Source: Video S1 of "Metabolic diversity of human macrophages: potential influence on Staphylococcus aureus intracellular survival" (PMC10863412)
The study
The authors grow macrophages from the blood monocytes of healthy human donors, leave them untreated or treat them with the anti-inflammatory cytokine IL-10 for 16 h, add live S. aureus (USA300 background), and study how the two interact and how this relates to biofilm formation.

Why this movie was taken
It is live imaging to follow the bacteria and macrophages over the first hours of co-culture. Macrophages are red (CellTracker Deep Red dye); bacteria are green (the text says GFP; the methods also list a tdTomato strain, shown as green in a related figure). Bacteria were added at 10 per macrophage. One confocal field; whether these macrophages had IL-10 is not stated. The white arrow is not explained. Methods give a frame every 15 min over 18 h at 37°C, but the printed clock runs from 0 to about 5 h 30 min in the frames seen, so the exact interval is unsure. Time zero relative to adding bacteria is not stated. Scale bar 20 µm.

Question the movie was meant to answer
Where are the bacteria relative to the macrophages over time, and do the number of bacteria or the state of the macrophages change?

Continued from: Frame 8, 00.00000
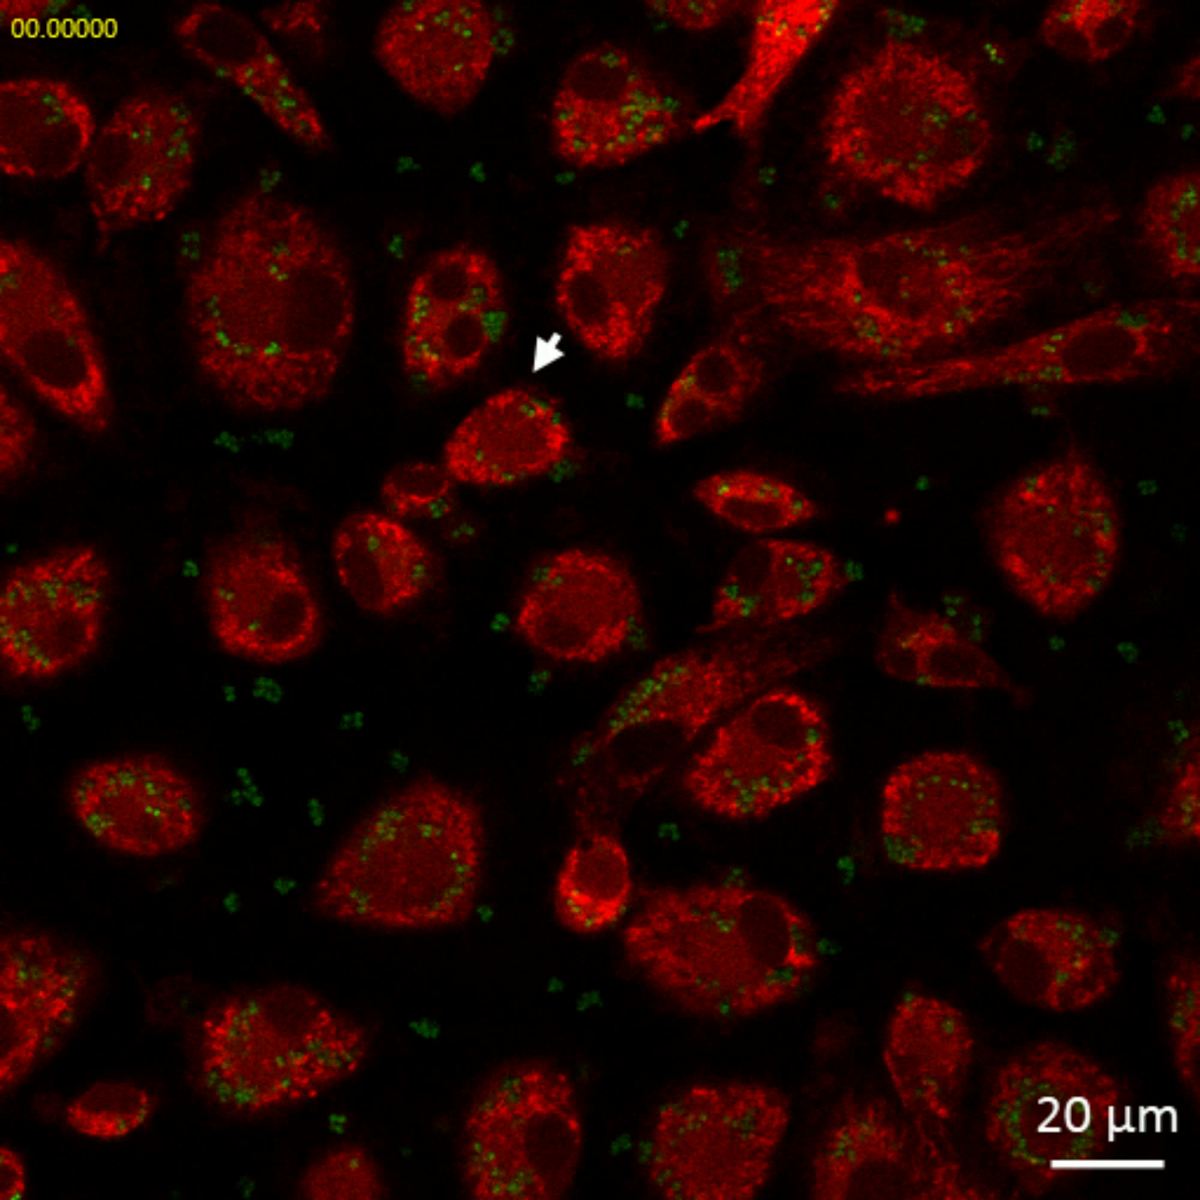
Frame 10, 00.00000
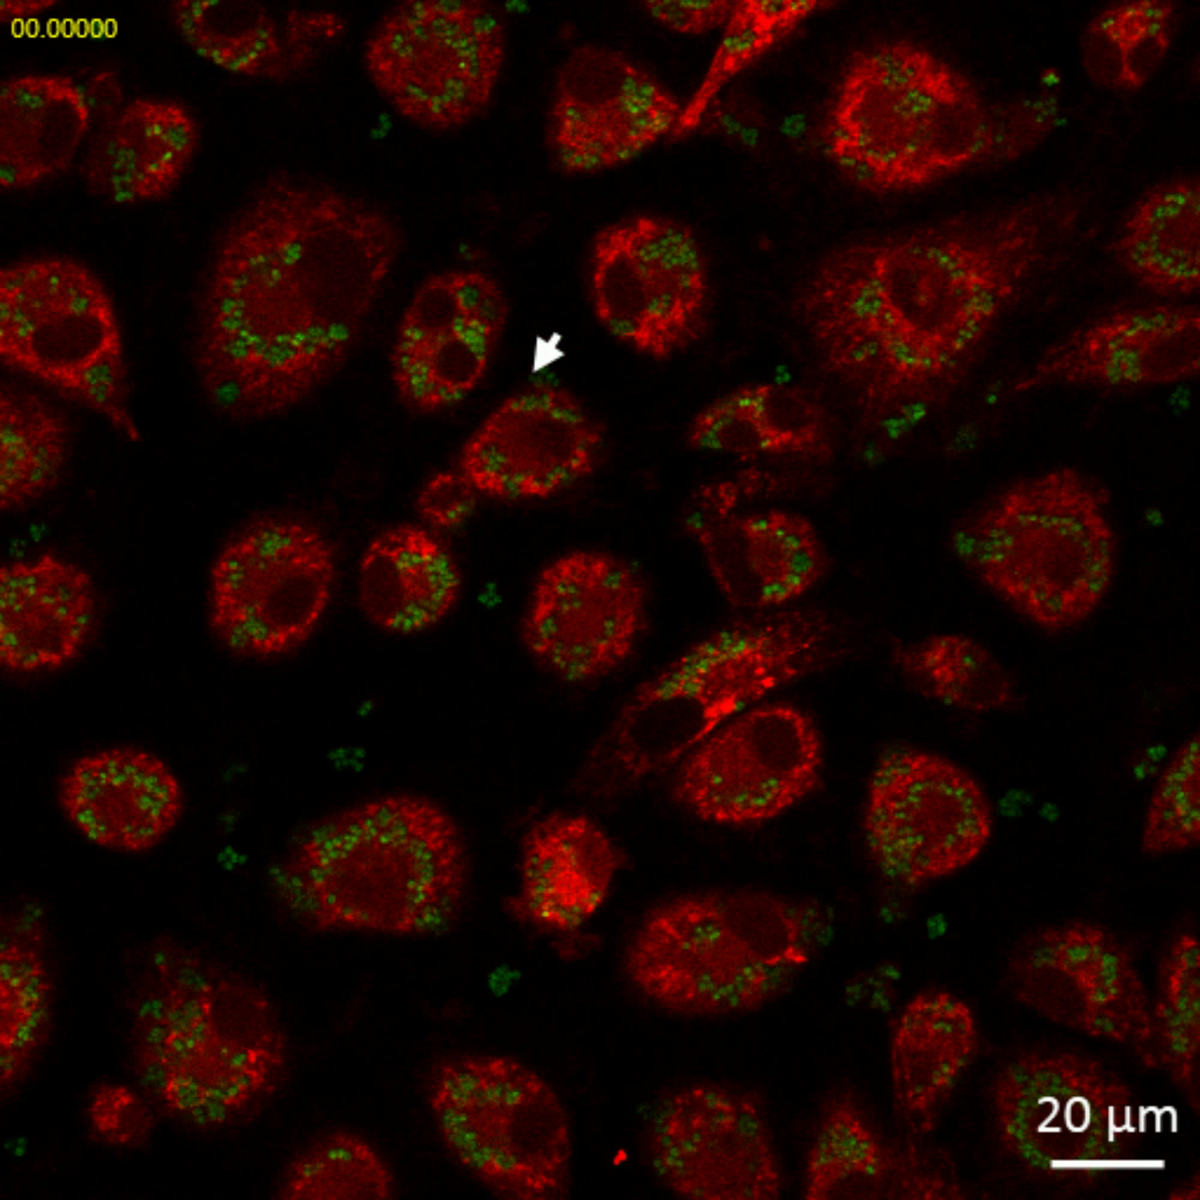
The macrophages are now clearing the gaps: they already held most of the *S. aureus* in this section, and free cocci have fallen by nearly half while the load inside cells has risen by more than half. Uptake has overtaken settling and growth outside. The small round macrophage below the arrowed cell shows the likely cause. A packet of about ten cocci gathered against its lower edge, then vanished from outside as a dense group appeared in its cytoplasm, consistent with engulfment of a whole packet.

The macrophage above and to the right of the arrow went from a few spots to a compact patch of over a dozen, after cocci had appeared at its margin. Division inside phagosomes could add to such patches. In many cells the cocci form arcs around the nucleus, probably as phagosomes move inward. A new packet touches the arrowed macrophage's upper edge.

The teardrop cell has become broader, rounder and ragged-edged, which could be ruffling or early stress. Dye retention elsewhere still argues against widespread lysis.

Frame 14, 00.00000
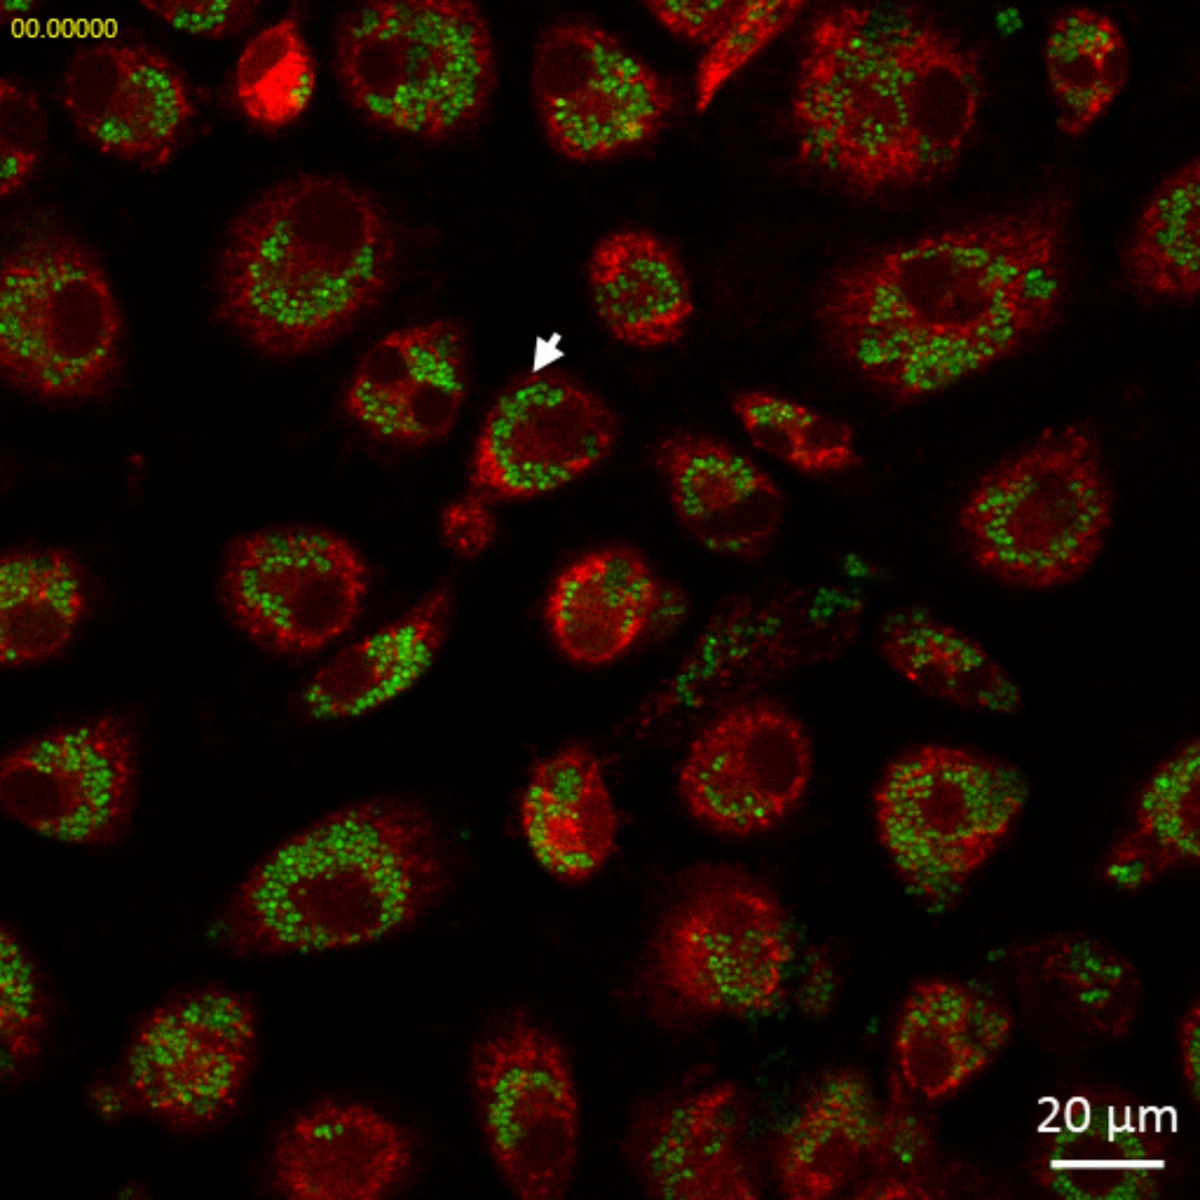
The macrophages have cleared most free *S. aureus* from this section, but their internal load is still rising and at least one host cell has probably failed. The dim, elongated macrophage beside the centre lost most of its dye and its nuclear outline abruptly, leaving scattered cocci in a faint remnant. Neighbours kept their dye, so bleaching is unlikely. Membrane rupture, perhaps by leukocidins, fits best, though a shift out of the section could contribute. A dim cell at the lower right may be following.

Some packets were engulfed, yet the arcs of cocci around nuclei in the large cell below centre and the spindle-shaped cell below the arrowed one kept thickening when few cocci remained outside. This suggests replication inside phagosomes. Intracellular cocci also look brighter, which may make more of them detectable; it gives no sign of widespread killing.

The teardrop cell has kept its dye and taken on many cocci, weakening my suggestion of early stress.

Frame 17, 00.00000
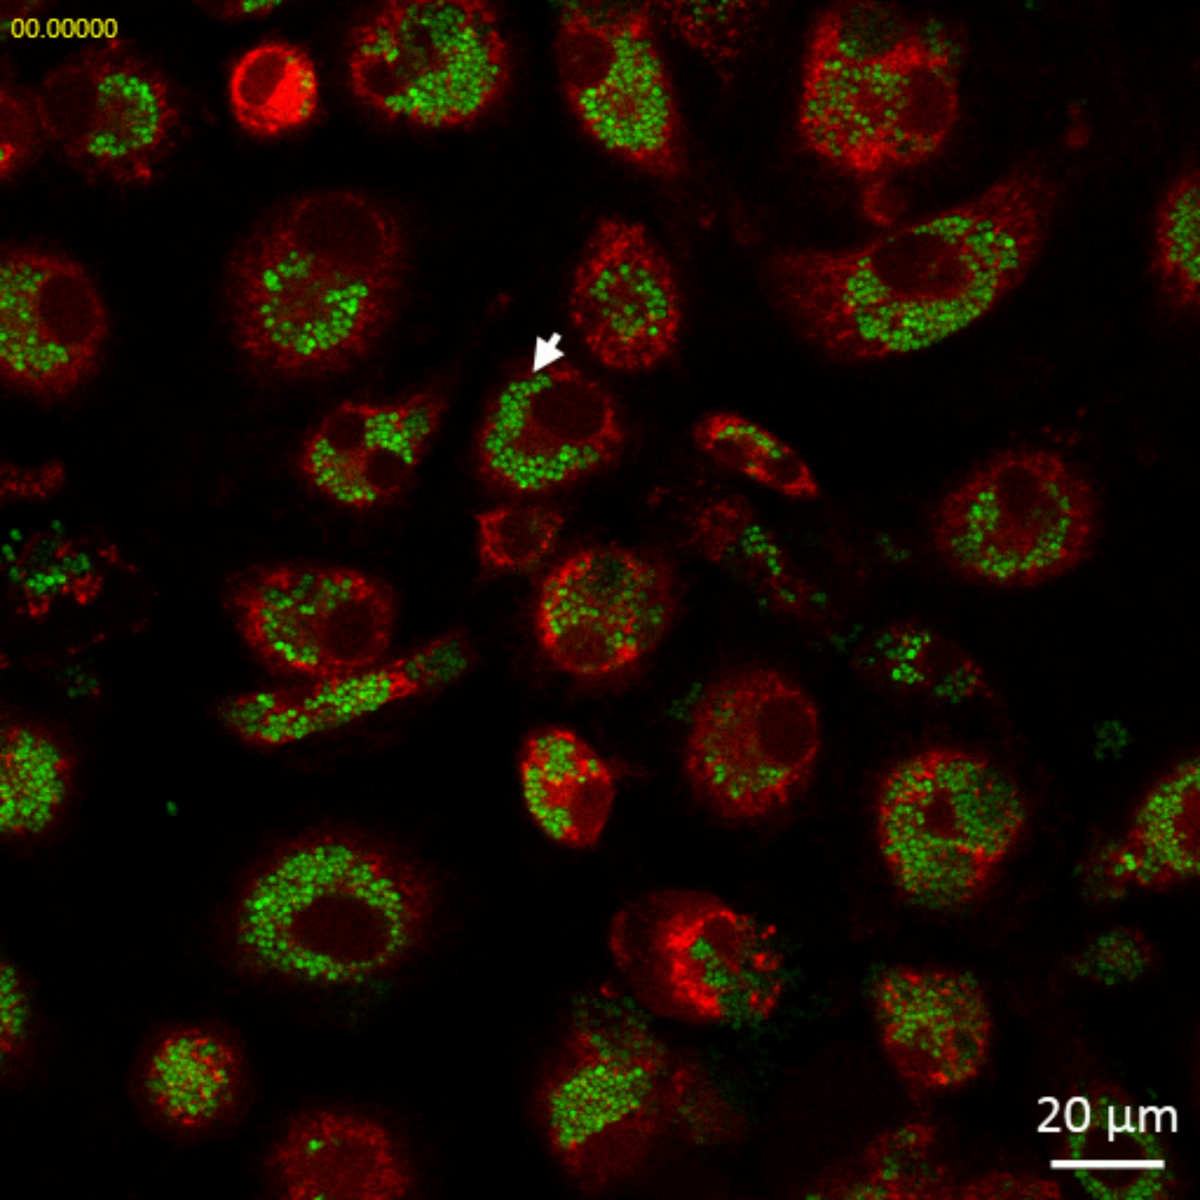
Host-cell failure is spreading while *S. aureus* accumulates inside surviving macrophages. The macrophage to the right of the arrowed cell first elongated, with its dye intact, until its end met the slim loaded neighbour below it; both then lost most of their dye in the same step, leaving faint remnants with scattered cocci. Failure of a touching pair together could mean damage passing at contact, though shared local toxin or coincidence would look the same. A left-edge macrophage likewise collapsed into dye fragments and loose cocci. The dim cell at the lower right, suspected earlier, is now little more than a bacterial cluster. Such sudden loss beside well-dyed neighbours fits membrane rupture, probably by leukocidins or a host lytic death program. Load alone does not decide it: the large cell below centre holds far more cocci and remains intact.

In the arrowed macrophage, a thin arc of cocci thickened steadily into a packed crescent around the nucleus with almost no bacteria outside, strengthening the case for intracellular replication. The arrow may mark this growth rather than engulfment alone.

Near the lower edge, a macrophage has dye clumped beside a smooth, pale dome, possibly blebbing before failure. Ruptured cells could return cocci to the medium for re-uptake.

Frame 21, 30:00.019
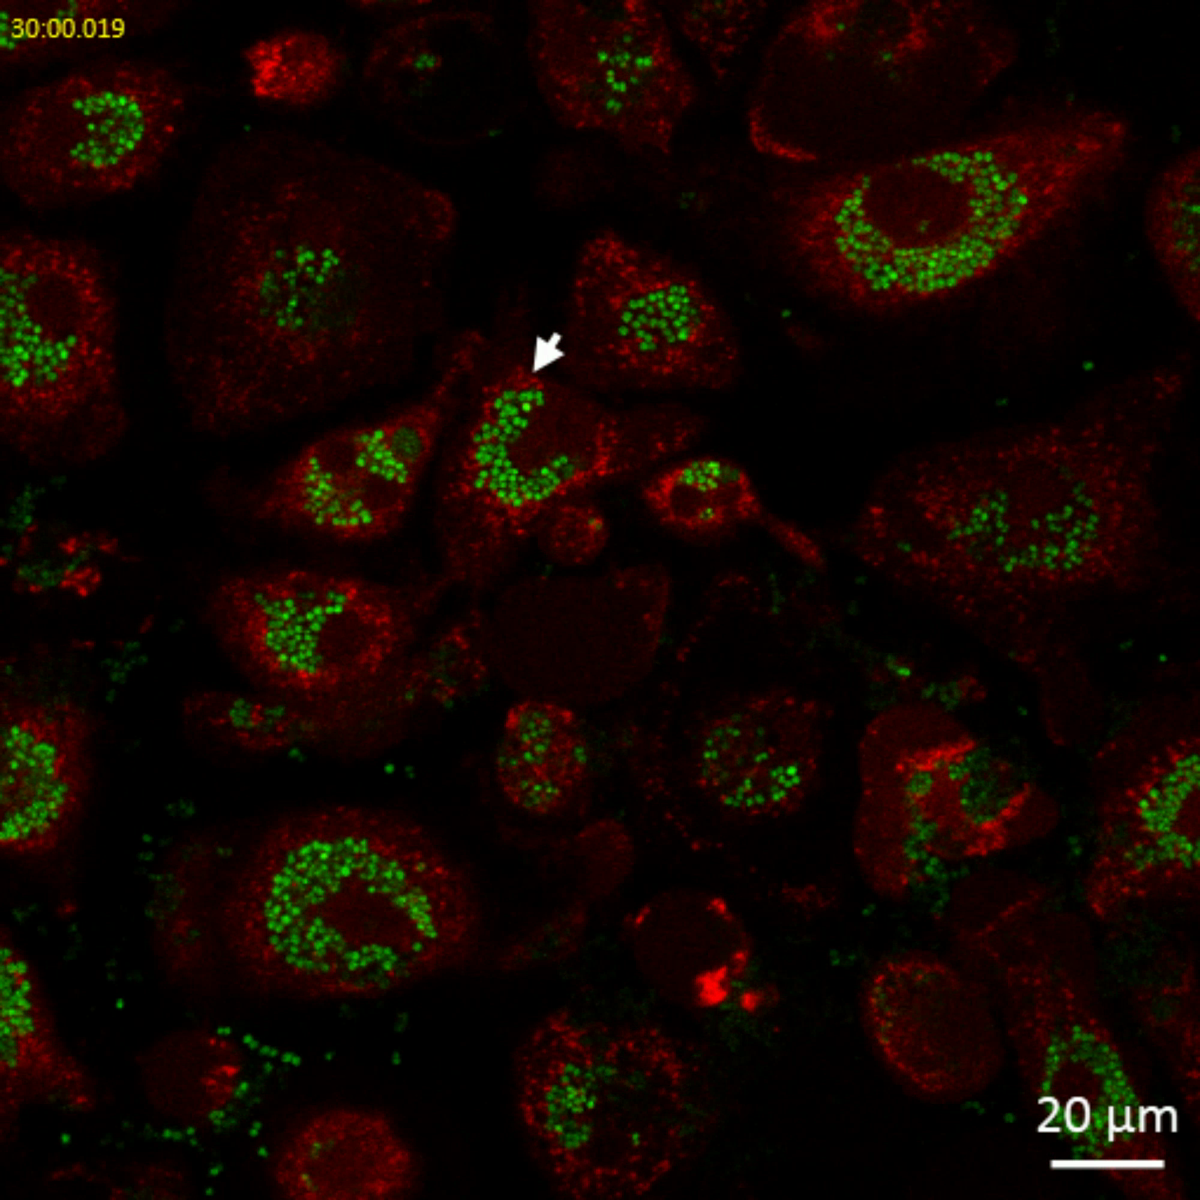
Lytic host-cell death is now widespread, and *S. aureus* is back outside the macrophages. The round loaded macrophage just below the arrowed cell swelled, diluted its dye and became a smooth, pale dome without visible cocci. The upper-right macrophage ballooned similarly. Two of the most heavily loaded cells also failed within single steps: the top-edge cell dimmed to a few cocci, and the spindle-shaped cell below the arrowed one collapsed, leaving about a quarter of its bacterial signal. Such swelling suggests water entering through membrane pores, perhaps leukocidins or host gasdermin D, though no marker here tells them apart. The lower-edge cell, now a pale sphere with clumped dye, supports the earlier blebbing suggestion.

At the lower left, the small round macrophage lost dye, then loose cocci appeared around it, fitting release of surviving bacteria.

The arrowed cell and the large cell below centre remain dyed and loaded, but their crescents have stopped thickening. Several survivors look broader and flatter with fewer cocci. A section nearer the substrate could contribute and reveal more extracellular cocci, but the angular and two-nucleus cells look unchanged beside them, so it cannot be the whole cause. The lower count is not evidence of killing.

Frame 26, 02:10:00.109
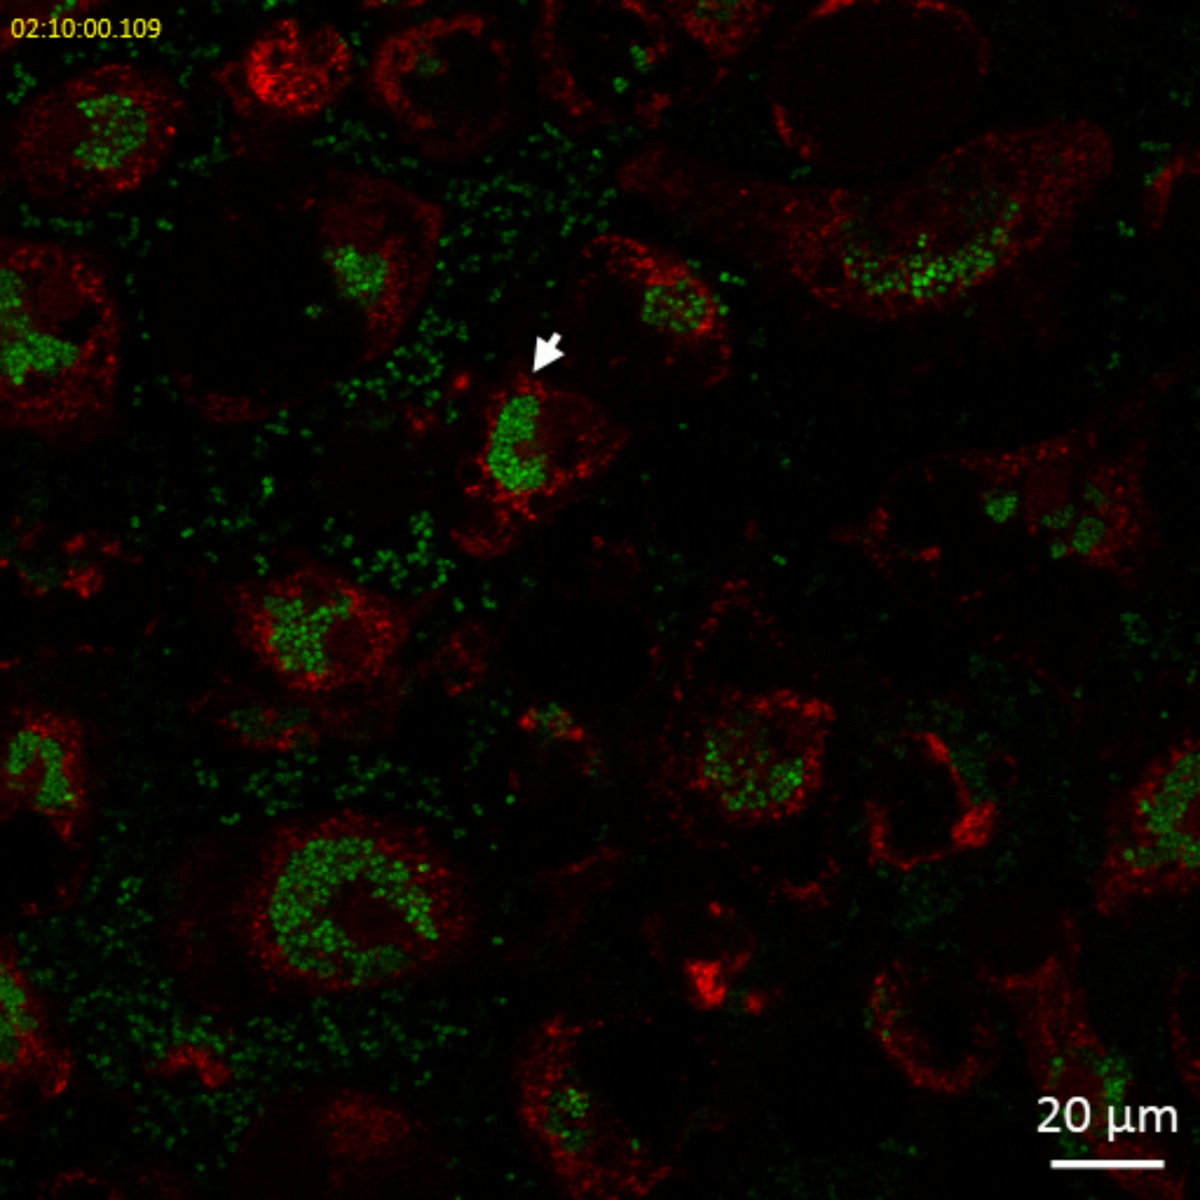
Growth has moved outside the macrophages: extracellular *S. aureus* now multiplies while the surviving phagocytes no longer contain it. A few cocci around the ruptured lower-left macrophage and in the upper gaps became loose fields of hundreds. Free cocci about tripled between 30 min and 1 h 10 min, then the rise slowed and had almost levelled by 2 h 10 min. Small groups enlarging in place fit division, probably fed by host-cell contents, with continuing release adding to it. This weakens my suggestion that a lower section explained the extra cocci.

Two loaded macrophages failed between 30 and 50 min. The two-nucleus cell beside the arrowed one lost nearly all its cocci from the section and later faded to a ghost, as did the pale dome below. The large angular cell flattened and lost about three quarters of its bacterial signal. Swelling may have pushed cocci out of plane before rupture.

Survivors look compromised. The large pale left macrophage drew its cocci into a tight patch while the rest of its cytoplasm lost its dye, mostly between 1 h 10 min and 1 h 50 min, as if soluble contents leaked out. The arrowed cell shrank and its crescent compacted, which suggests cytoplasmic collapse more than replication. The large cell below centre stays loaded and dyed, but free cocci nearby go largely uneaten.

